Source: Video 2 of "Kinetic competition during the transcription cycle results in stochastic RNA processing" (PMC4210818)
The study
The authors use dual-colour single-molecule RNA imaging in living human U2-OS cells to study the timing of transcription and splicing of a stably integrated, doxycycline-induced human β-globin reporter gene.

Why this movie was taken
It illustrates how the transcription site (TS), where new RNA is made, is followed in 3D over time. Red is PCP-mCherry bound to PP7 hairpins in the second, terminal intron; green is MCP-GFP bound to MS2 hairpins in the 3′ UTR (exon signal). Unbound coat proteins also fluoresce. Left panel: intron; centre: exon; right: merge. Each panel has a square maximum-intensity projection from the top and narrow rectangular projections from the sides. The blue box and cross are overlays marking the TS position given by the tracking software. No drug treatment is mentioned. The methods give widefield z-stacks of 7 or 9 planes, 0.5 µm apart, every 10 s; one movie frame per stack is likely but not stated. No clock or scale bar is visible.

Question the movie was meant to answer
Where is the transcription site in each colour over time, and what does its signal do in each channel?

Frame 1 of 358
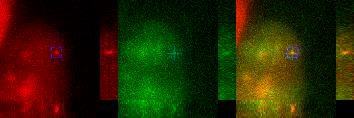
The reporter gene sits at a fixed place in the genome of this U2-OS cell, and RNA polymerase II copies the second intron before it reaches the 3′ UTR. Each nascent RNA should therefore bind PCP-mCherry on its PP7 hairpins first, then MCP-GFP on its MS2 hairpins. Splicing removes the intron label, while cleavage and release carry away the exon label, so the order in which the two signals fall can show whether splicing comes before or after release. Several transcripts may share the site, so its brightness reports how many labelled RNAs are there, not one molecule's history.

The gene is already active: PCP-mCherry forms a compact spot near the edge of the nucleus in projection, and both side projections confirm a focus in depth. MCP-GFP has a weaker but real focus there, matched in the side views. This fits polymerases that have passed the intron hairpins while fewer RNAs yet carry MS2 loops, although the two labels' brightness cannot be compared directly. The broad patches that are brightest in PCP-mCherry are probably nucleoli, which hold free coat protein, rather than transcription sites. A neighbouring cell, bright mainly in PCP-mCherry, probably expresses the two coat proteins in a different ratio.

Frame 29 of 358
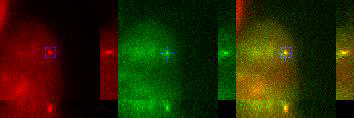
The gene now holds more RNA that has been copied into the 3′ UTR: MCP-GFP at the transcription site roughly doubles over the first 20 or so frames, peaks around frames 21–25, and is still a distinct focus at frame 29 with a matching spot in both side projections. PCP-mCherry stays almost level throughout, so intron-containing RNA is still present as exon label builds up. Polymerases have probably moved on from the intron into the MS2 region, while unspliced transcripts persist or new ones replace those that splice. Overlap alone cannot show that both labels sit on the same RNA.

If each frame is one 10 s stack, the rise took about 3.5 minutes. In a similar β-globin reporter in U2-OS cells, polymerase elongates at about 3.6 kb per minute but many polymerases pause for minutes [PMC3019111], so the rise probably reflects several transcripts rather than one.

The site shifts in the same direction as the nucleus, so much of its movement is probably nuclear or cell motion rather than the locus travelling through chromatin.

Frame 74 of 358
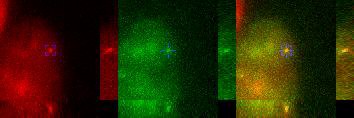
The gene loses part of its exon-labelled RNA and then regains it, without ever emptying. MCP-GFP at the site falls by about 40% from frame 29 to a trough around frames 50–68, then recovers most of the loss by frames 71–75, with a matching focus in the side projections. PCP-mCherry dips by about a fifth near frames 41–50, recovers by about 53, and is at an ordinary level at frame 74.

If frames are 10 s apart, the exon trough lasts about 3 minutes. Release of RNAs that had reached the 3′ UTR, faster than new ones arrived, would explain the fall, and a fresh group of transcripts entering the MS2 region would explain the return. The intron recovery precedes the exon recovery by roughly 3 minutes, as expected if the same polymerases passed the intron first, but one such sequence could be coincidence. The recovery argues against bleaching as the cause of the dimming.

Because neither label is cleanly lost, this interval cannot tell whether splicing precedes release. The locus moves only a little within the nucleus, consistent with a gene confined by its surrounding chromatin.

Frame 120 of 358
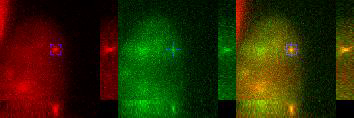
The gene has probably taken on a fresh group of transcripts that carry the intron. PCP-mCherry at the site stays level until about frame 110, then rises by about a third by frames 116–120, while the surrounding unbound protein hardly changes. That argues for more intron RNA at the gene rather than a general brightening, although focus could add to it.

MCP-GFP does not rise in step. It varies modestly, with a small dip near frame 97, and is back at its average level by frame 120 with a clear focus in every view, so the site's balance tips toward intron because intron is gained rather than because exon is lost. Slower splicing would keep intron label longer without adding exon label, so it remains possible. New synthesis fits equally well and predicts that MCP-GFP should rise within a few minutes, unless older RNAs leave at the same rate.

At 10 s per frame, the intron gain takes only about 1–2 minutes. Exon label never empties, so the order of splicing and release remains unresolved. The locus shifts together with the nucleus.

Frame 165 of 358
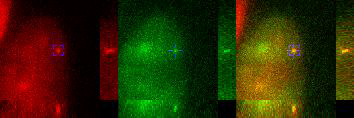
The gene loses the extra intron-labelled RNA it had gained, and exon label does not rise to replace it. PCP-mCherry at the site stays high to about frame 130, falls by about 15% by frames 136–140, and then holds near its average level. MCP-GFP is steady until about frame 135, dips by roughly a quarter around frames 140–145, and is a clear focus again from about 146 to 165, no brighter than at frame 120.

The exon rise I predicted therefore does not appear. If the added intron label was new RNA, those transcripts reached the MS2 region while a similar number of older RNAs left, so exon number stayed flat. Otherwise, the intron gain came from slower splicing or better focus rather than more transcripts. The exon dip with intron label still present could reflect release of older RNAs before younger ones gained MS2 loops, but it lasts only about 1–2 minutes at 10 s per frame, and the tracked exon position strays slightly there, as expected for a weak spot.

Neither label disappears, so the order of splicing and release stays unresolved.

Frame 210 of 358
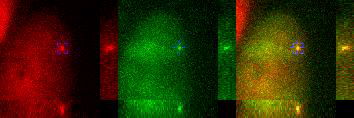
The gene fills rapidly with exon-labelled RNA at the end of this interval, its largest exon gain so far. MCP-GFP is slightly below average to about frame 185, falls further around frames 186–200, then nearly doubles to a compact, bright focus in all views by frame 210. PCP-mCherry stays close to level throughout, rising only about 10% as exon label surges.

If frames are 10 s apart, the surge takes about 2 minutes and far exceeds the frame-to-frame noise. Better focus alone should have brightened both labels, so more RNAs at the gene now carry MS2 loops. No comparable intron rise comes first. Probably either several polymerases reached the 3′ UTR close together while new intron synthesis balanced splicing, or finished RNAs are being held longer before release. Earlier work on a similar reporter found that RNA can stay at the gene for some time after elongation ends [PMC3019111]. These signals alone cannot separate the two.

The locus moves outward in the same direction as the nucleus, but somewhat farther. The order of splicing and release remains unresolved.

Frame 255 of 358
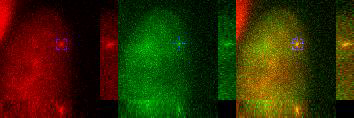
The gene carries its heaviest load of exon-labelled RNA so far, then loses the excess. From frame 211 to 240, MCP-GFP stays on a high plateau, peaking near 234, and PCP-mCherry is also high, most clearly at 221–230; both are compact foci in all views. This persistent overlap fits some RNAs reaching the 3′ UTR before their terminal intron is removed, though separate RNAs sharing the gene would look the same.

PCP-mCherry slips back first, by about a fifth between frames 233 and 243, and then holds. MCP-GFP falls by about 40% between frames 236 and 255, ending a little below its average for the movie so far but still clearly above background with a focus in depth. If frames are 10 s apart, the plateau lasts about 5 minutes and the exon loss about 3.

Release of a group of finished RNAs faster than new ones arrive would explain the larger exon loss, and the small intron drop just before it could be their splicing. That order would suit splicing before release, but the lead is about a minute and rests on one event, and intron label remains on other RNAs, so the order stays unresolved.

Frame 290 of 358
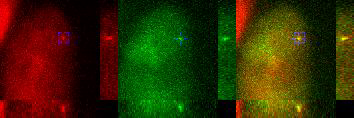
The gene returns to a moderate, mixed load of RNA, with neither label dominating by the end. MCP-GFP at the site stays low from about frame 250 to 265, recovers by roughly a quarter to a small peak at 266–270, stays near average to about 285, and slips back slightly by 290. PCP-mCherry is level until a modest peak at 281–285, then falls back to just below average by 290. At frame 290 both labels are still foci in the top and side projections.

These changes are small, about 10–30%, and fit ordinary turnover: a few transcripts reach the MS2 region, a few new introns are copied, and splicing and release remove others. The exon gain comes before the intron peak, so this is not one group of transcripts passing first the intron and then the 3′ UTR. The order of splicing and release remains unresolved.

The locus moves by more than the width of its spot toward the nearest end of the nucleus, while the nuclear outline shifts much less. The pattern of bright patches in the nucleus also changes, so the nucleus may be turning, although local movement of the chromatin could contribute.

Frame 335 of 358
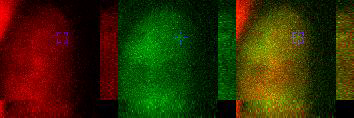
The gene loses most of its labelled RNA, the first convincing clearing of the site. PCP-mCherry is a clear focus at 297, then declines steadily from about frame 300, reaches half its level near 319 and is very weak by 335. MCP-GFP goes later and less smoothly: it holds until about 309, dips at 311–313, returns almost to its previous level at 314–319, and then falls to half by about 327. At 335 only a faint exon trace remains.

New initiation has probably stopped or become rare, so splicing and release clear the remaining transcripts without replacement, as at the end of a transcriptional burst. If frames are 10 s apart, the clearing takes about 5 minutes. Around frames 314–319, exon label is nearly full while intron label has halved, so some RNAs at the gene have probably lost their intron before being released. That favours splicing before release for those RNAs, but the lead is only about a minute in one event.

The focus stays well inside the imaged depth as it fades, so the locus did not simply drift out. It also fades relative to the unbound protein around it, whereas bleaching should dim both. The tracking marks persist, but they do not show that RNA is present.

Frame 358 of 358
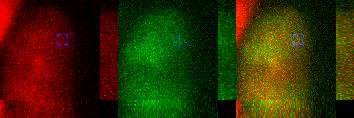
The gene stays nearly silent to the end of the movie. Neither PCP-mCherry nor MCP-GFP rebuilds a clear focus at the site, and intron label fades almost to background. Faint MCP-GFP traces persist in the depth views at the site's position; over this interval as a whole the exon signal is roughly a third of its usual level and slowly falling, but in single frames it is close to noise. A few RNAs that have lost their intron may still be held at the gene, or the weak residue may partly be background. At 358 the exon tracking position strays from the intron position, as expected when the spot is too weak to fit.

If frames are 10 s apart, the site has been without a clear focus for about 4 minutes. No new intron signal appears, and the nucleus moves little, so a pause in initiation is the likeliest cause, probably an off period between bursts. The movie ends too early to show whether the gene restarts.

Across the movie, the gene carries a changing mixture of transcripts and then clears, with intron label leaving slightly ahead of exon label. One such event cannot establish the usual order of splicing and release; that would need many traces analysed together, for instance by correlating the two signals.

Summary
In this U2-OS cell, the β-globin reporter carries nascent RNAs that gain PCP-mCherry once the terminal intron is copied, then MCP-GFP in the 3′ UTR. Splicing removes the first label and transcript release the second, so the site's brightness reflects a balance of arrivals and losses.

Times assume one frame per 10 s. The gene begins with clear intron label and a weaker exon focus. MCP-GFP doubles by frames 21–25 (about 4 min), falls by about 40% around frames 50–68, and recovers. PCP-mCherry steps up by a third near frames 110–120 and falls back by 140, without a matching exon rise. MCP-GFP then nearly doubles between frames 198 and 210, holds its highest level to about 240 (33–40 min), and drops by about 40% by 255, with only modest changes in intron label. From about frame 300 (50 min) both labels decline, intron slightly ahead of exon, and from 335 to 358 (56–60 min) the site has no clear focus, probably because initiation paused.

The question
The movie answers this well for position and partly for kinetics. The transcription site lies near the nuclear edge in projection, and both labels mark it in matching positions in the top and side projections (frames 74, 210). It mostly moves with the nucleus until about frame 255, then shifts toward one nuclear end by 290, farther than the nuclear outline does. PCP-mCherry is present from the start, varies by about a fifth around its mean until 300, and reaches half by about 319. MCP-GFP varies more, about twofold, stays well above background at 255, and reaches half by about 327. At 358 the tracked positions separate because the spot is too weak to follow. Brightness was compared with the local background; the display appears rescaled over time, so absolute levels are not known.

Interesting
1. The gene falls nearly silent for about 4 min after some 50 min of activity. This could be an off period between bursts. I am fairly sure that the RNA is mostly gone, because the focus fades while still well inside the imaged depth, but less sure of the cause. Longer recordings with a DNA label on the locus would test this.

2. As the site clears, intron label leaves before exon label by about a minute, and at frames 314–319 exon label is nearly full when intron label has halved. Some RNAs may be spliced while still held at the gene. I am moderately sure of the lag but only weakly of this reading, because it is one event. Cross-correlating many traces, with a splicing inhibitor as a comparison, would test it. Work on endogenous human genes finds that introns differ in how much splicing happens after transcription [PMC10997330].

3. Exon label surges at frames 198–210 without a preceding intron rise. Several polymerases may have reached the 3′ UTR together, or finished RNAs may have been held longer before release. I am sure of the surge but not of its cause. Labelling the 5′ end as well, or slowing 3′ cleavage, would separate the two.

